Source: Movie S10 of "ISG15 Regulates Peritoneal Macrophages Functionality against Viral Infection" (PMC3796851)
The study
The authors compare cells from wild-type (ISG15+/+) and ISG15-knockout mice, including resident peritoneal macrophages, and examine their responses to virus infection and their handling of particles, with and without drugs or activating treatments.

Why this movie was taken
It is one of a set of bead assays under different treatments. Here ISG15+/+ peritoneal macrophages were treated with lipopolysaccharide (LPS), a standard macrophage activator; the text says without prior interferon treatment, although a related figure legend describes interferon pretreatment. The cells were given 1-µm latex beads described as conjugated to GFP (green); the number of beads per cell for this movie is unsure (10 or 20). Grey is the transmitted-light image of the cells. Single panel, live imaging on a confocal microscope. The printed clock runs from 0 to 1 h 55 min over 24 frames, about 5 min apart (the methods say 10 min). Scale bar 50 µm.

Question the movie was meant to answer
How do LPS-treated wild-type macrophages interact with the beads over about two hours, and do they take them up?

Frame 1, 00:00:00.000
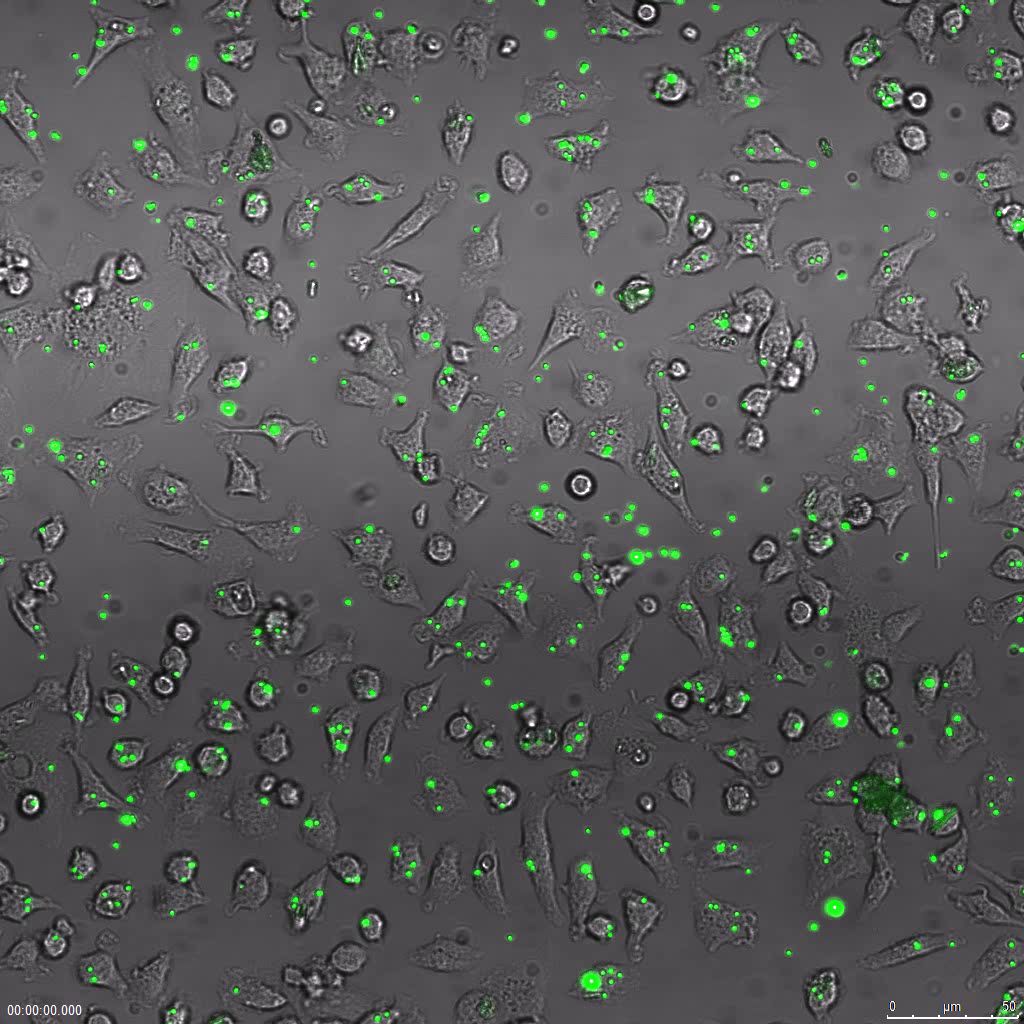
Resident peritoneal macrophages are professional phagocytes. They can bind uncoated particles such as latex through scavenger receptors, push actin-driven membrane around them, and carry them inward in phagosomes that later fuse with lysosomes. LPS acts through TLR4, switching on inflammatory genes and, through TRIF, type I interferon, which in turn induces ISG15. Activation also remodels the actin cytoskeleton and adhesion. The experiment asks how wild-type cells in this state capture and handle GFP-labelled beads.

The macrophages are already adherent and mixed in state: many are flattened, polygonal or elongated with tapering processes, while others are compact and refractile, perhaps loosely attached, less spread or dying. Capture has evidently begun before the clock starts, because many cells carry one to several beads over their bodies, some in tight clusters, while others have none. Unbound beads remain on the substrate between cells, so there is still prey to collect. A single overlay cannot separate beads inside a cell from beads stuck on top, so uptake must be judged from whether they later travel with the cell. A few cells, notably in one clump, show a dim granular signal rather than discrete beads, possibly autofluorescence or dye in damaged cells; this should not be counted as uptake.

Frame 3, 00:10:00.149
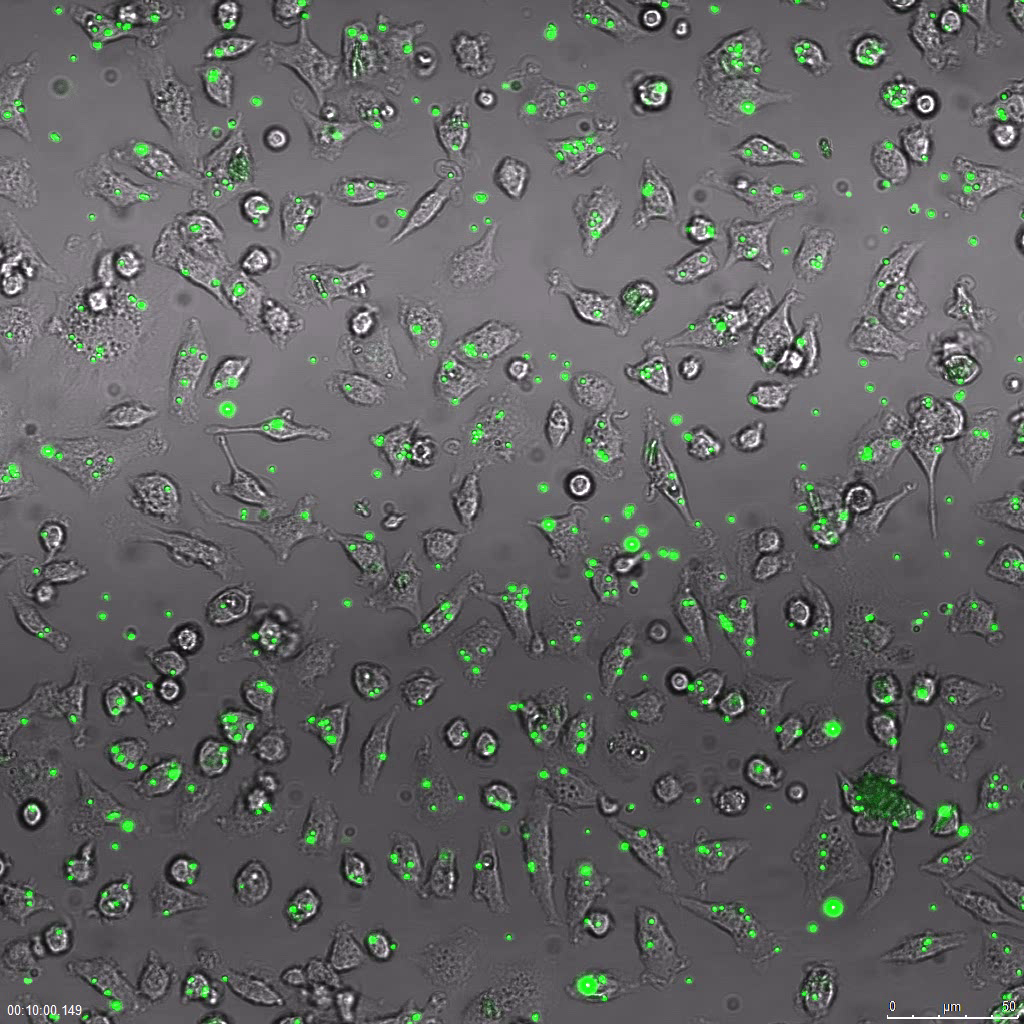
The macrophages are crawling and reshaping quickly, and many carry their beads with them, the first support for firm capture. In the central pair of elongated cells, the upper cell pulls in its trailing process within five minutes, rounds up and moves about a cell width away from its neighbour, taking its bead cluster along. Just below the main group of free beads, another cell stretches into a wedge with its beads still gathered at one end. Such turnover of protrusions and adhesions probably reflects actin assembly at the front and myosin contraction at the rear.

Travelling with the cell shows attachment, but beads stuck to the surface would travel too, so engulfment remains unproven. Most beads in that free group have barely shifted and remain uncollected, so beads resting on the substrate seem to need a cell to reach them. New beads also appear across the field, from about 445 to 515 bead spots in ten minutes, probably settling from the medium, so some may land directly on cells. The dim granular clump is little changed, so it still should not count as uptake.

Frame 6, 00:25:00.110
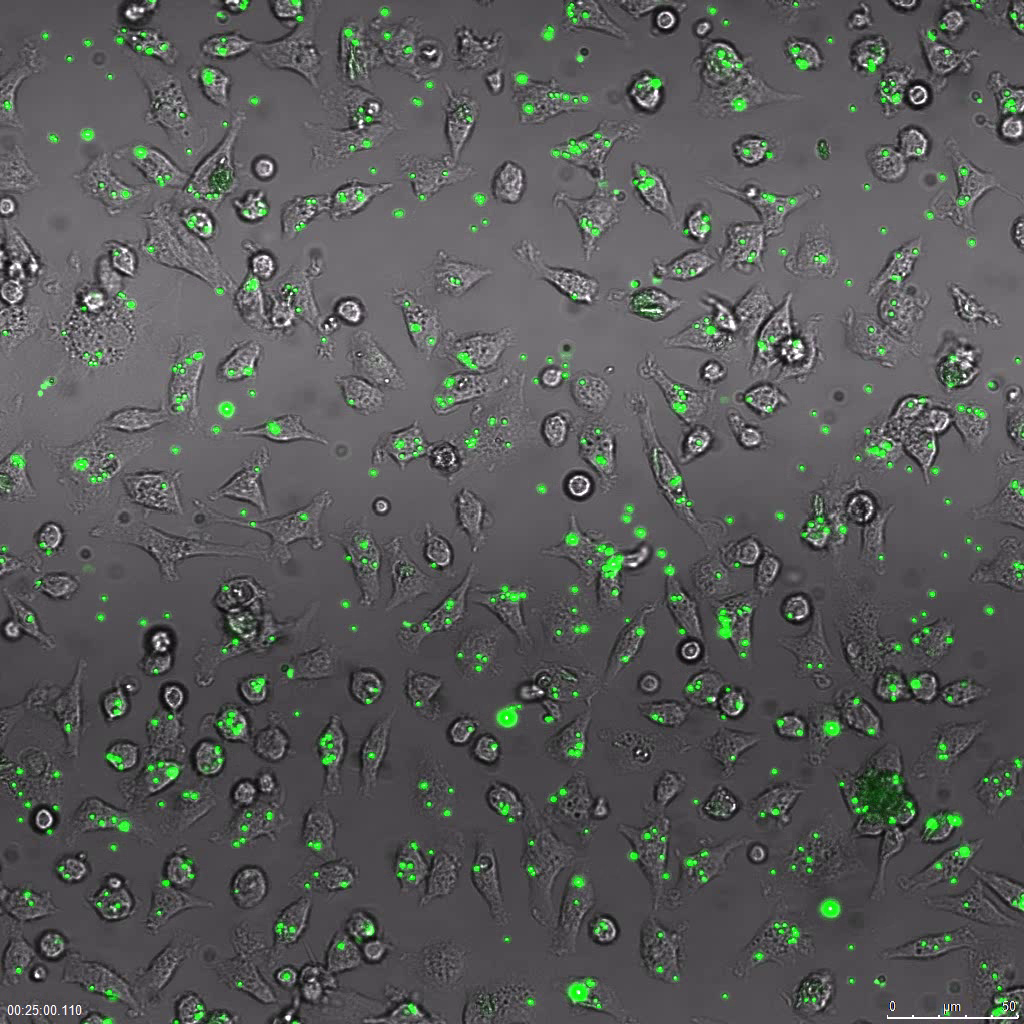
Contact with moving macrophages is now turning free beads into captured ones. The macrophage just below the main group of free beads reaches the large bright bead or clump, which shifts toward it within about five minutes and by 25 min sits among its other beads, where it meets a neighbouring cell. Later, a nearby elongated macrophage extends its tip to one of a pair of stationary beads and draws it a short way inward, while its partner stays put. Retraction of a protrusion or rearward actin flow probably does the pulling. Isolated beads out of reach scarcely move, supporting contact-dependent capture.

In one broad, flattened macrophage, a bright bead cluster passes from the margin to over the cell body. This fits inward phagosome transport, but surface carriage or the cell's own reshaping could produce it, so internalization is still unproven. A large bright bead or aggregate also appears beside cells by 15 min, probably settling from the medium, and remains there.

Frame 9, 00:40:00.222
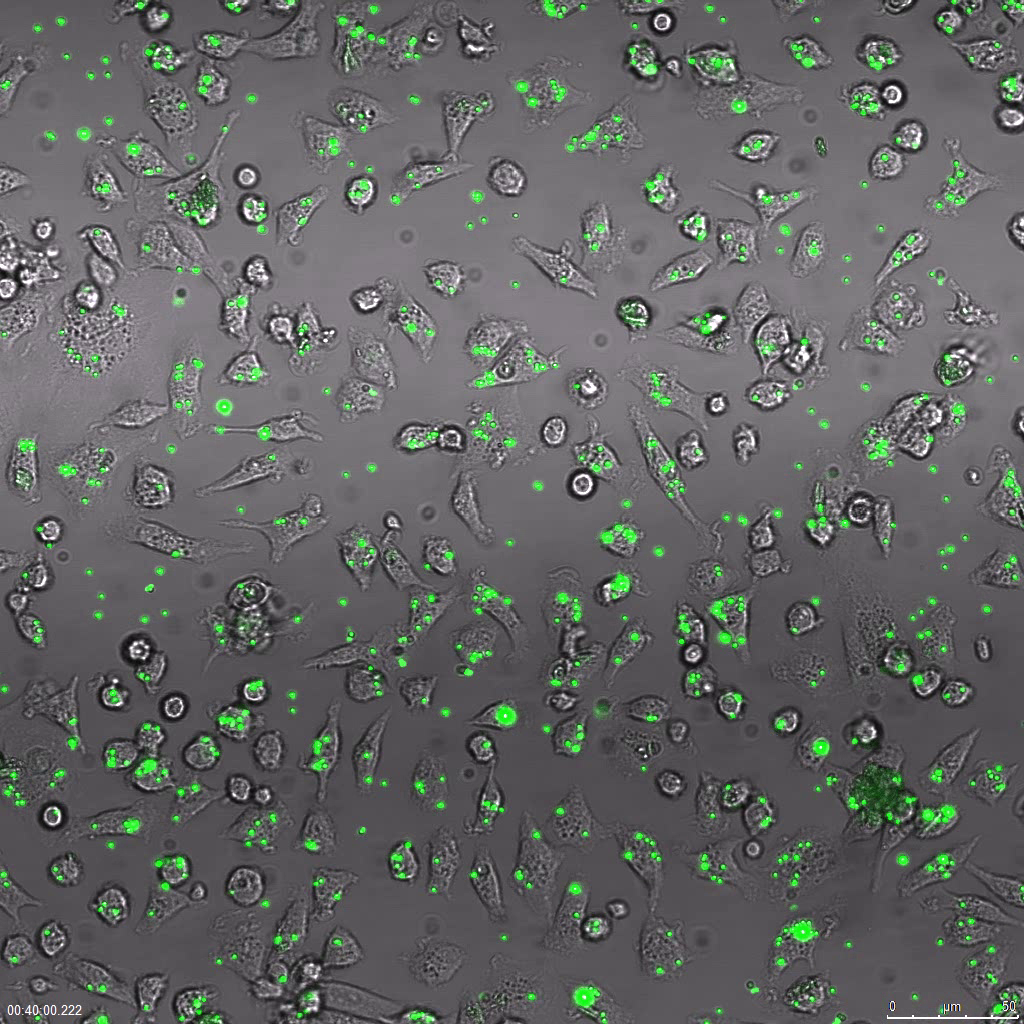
The macrophages are now taking on the largest targets, and the main group of free beads is nearly cleared, although new beads keep appearing elsewhere. Near the lower edge of the field, the isolated large bright bead or aggregate first edges about 5 µm toward a bead-carrying macrophage, then shifts about 12 µm and by 35 min lies over that cell, which has also moved to meet it. Two other large ones come to lie over the bodies of spread cells, whereas a similar one with no macrophage touching it stays put, again favouring contact-dependent capture. Covering such bulky targets probably demands more actin-driven membrane than a single 1-µm bead.

By the main free-bead group, the touching macrophages separate: one rounds up and leaves with the bright cluster, while the other keeps its large bead and, between 35 and 40 min, gathers another from the group. Cargo holding through this separation means strong attachment. Beads lying over cell bodies fit engulfment, but this view still cannot exclude binding on top.

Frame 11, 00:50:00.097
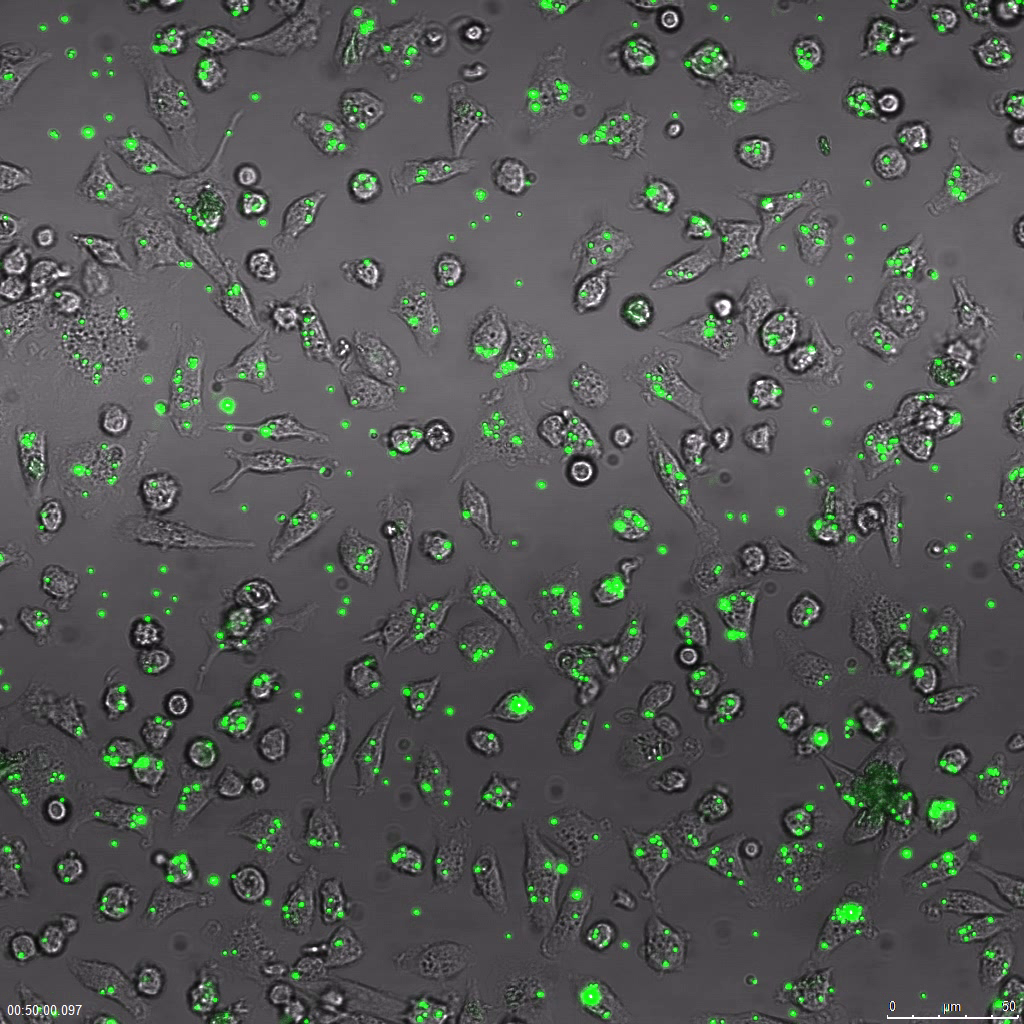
The macrophages now transport and concentrate what they have caught more than they add to it. Near the lower edge, the cell that took the large bead or aggregate carries it roughly 20 µm in ten minutes with the smaller beads around it, so this bulky load is firmly held and does not stop migration. Beside the dim granular clump, another macrophage rounds up and its spread-out bright beads draw into one compact cluster. Myosin-driven contraction or inward phagosome transport could do this, so engulfment remains likely but unproven.

Motility does not require cargo: a long, nearly bead-free cell retracts into a compact body within five minutes. The granular clump extends processes without gaining signal, so at least some of its cells are alive.

New large bright beads appear beside cells, probably from the medium, so crawling is not the only source of contact. Many free beads still sit uncollected.

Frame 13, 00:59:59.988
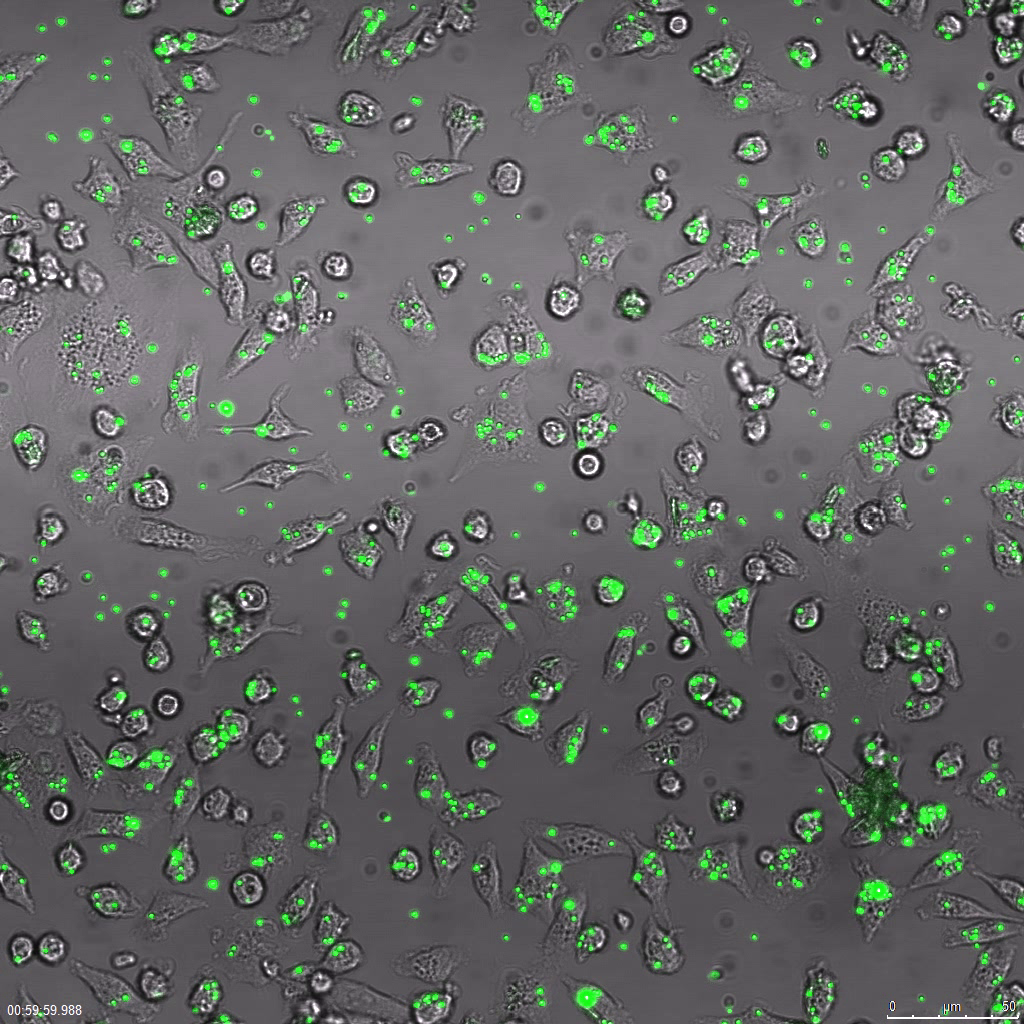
Bead position is following macrophage shape, so the concentration I described at 50 min is reversible and does not necessarily mark inward transport. Near the centre of the field, what appears to be the same bead-laden elongated cell shortens and fans out between 55 and 60 min, with its beads spread across the broad body and lower margin. Its compact neighbour stretches by 55 min, then rounds up again, regathering its beads. Actin-driven spreading and myosin contraction would redistribute phagosomes or surface-bound beads alike.

Capture continues locally: beside the dim granular clump, a compact macrophage closes on a small bead group over ten minutes, until the beads lie over it. Near the lower edge, the cell with the bulky load moves roughly another 15 µm with it, so migration is sustained. Beads keep their cells through these changes, supporting firm attachment or uptake, while many free beads stay uncollected. Their more ring-like look is probably a focus shift, not signal loss.

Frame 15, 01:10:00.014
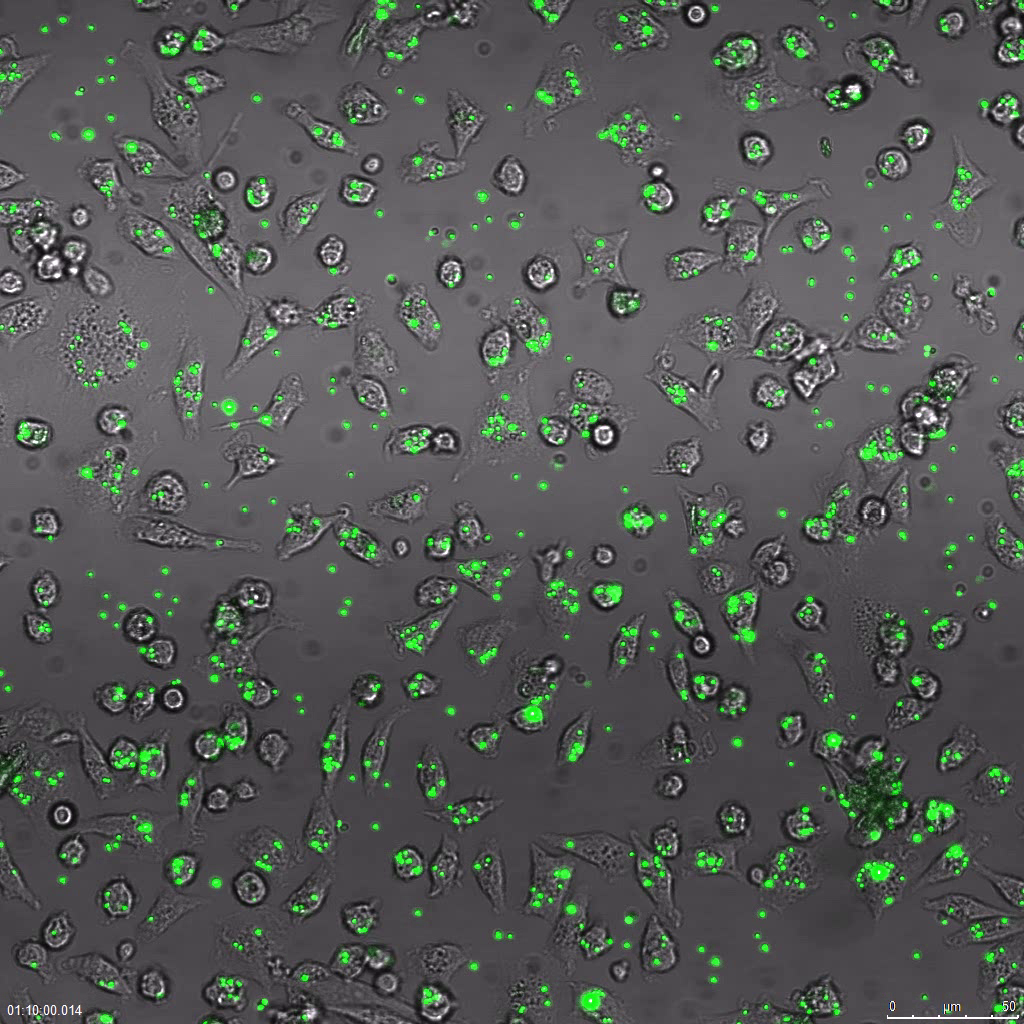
Heavily loaded macrophages keep remodelling without visibly shedding their cargo, so carrying beads does not lock their cytoskeleton. Below the dim granular clump, the bulky-load cell, now wedge-shaped, pulls in its tail and broadens by 70 min; its large bright bead or aggregate stays over the body while smaller beads spread around it. The load still advances, but only about 7 µm in ten minutes, half its earlier pace; stronger adhesion by the broader cell is one possible cause. Beside the clump, another loaded cell flattens by 65 min, then becomes compact against the clump, still holding its bright bead.

Holding is not the same as delivery: one macrophage's body shifts while beads remain strung along its thin process. More free beads also appear on the lower substrate, probably settling, so supply continues. Internalization remains unproven.

Near the centre, the cell that fanned out by 60 min stays broad, with beads across its body and lower margin and the same rod-like inclusions along one flank. Its compact, heavily loaded neighbour lies apart, so spreading here is sustained in one cell and not mimicked by two overlapping ones.

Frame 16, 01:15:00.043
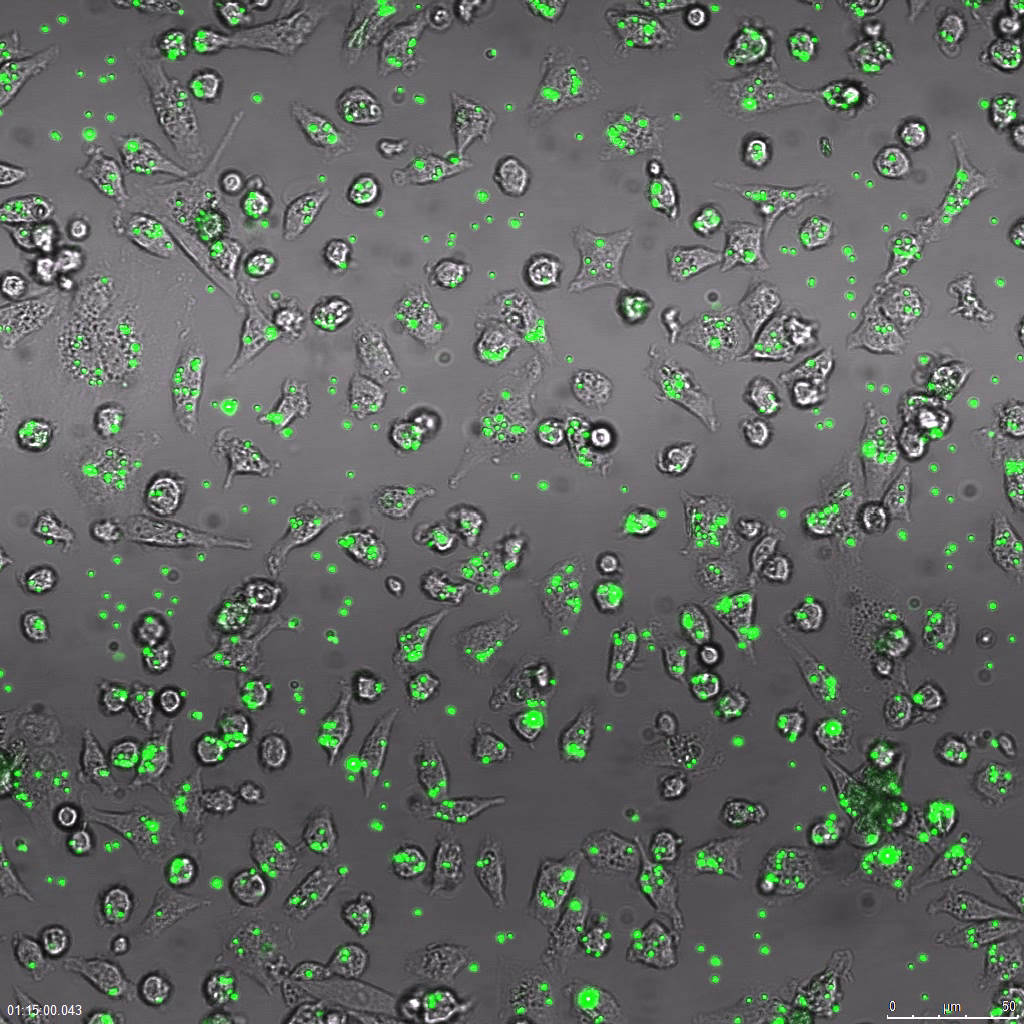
The macrophages are now drawing in some of the cargo they held at arm's length. The cell I described with beads strung along its thin process has retracted that process within five minutes, and beads now sit against its compact body, while the large bright bead beyond its tip stays behind. Attached beads can therefore be brought to the body by pulling in a protrusion, probably by myosin contraction, without needing phagosome transport along it.

Elsewhere, a macrophage left of the dim granular clump stretches out a narrow tail as its beads gather at the opposite, broader end. This fits polarization of the cell with cargo swept along, inside or outside. A loaded cell beside the clump moves roughly 10 µm toward it, keeping its beads.

A new large bright bead or aggregate appears against an elongated macrophage, probably from the medium, giving it a target without crawling. Many free beads remain uncollected, and internalization is still unproven.

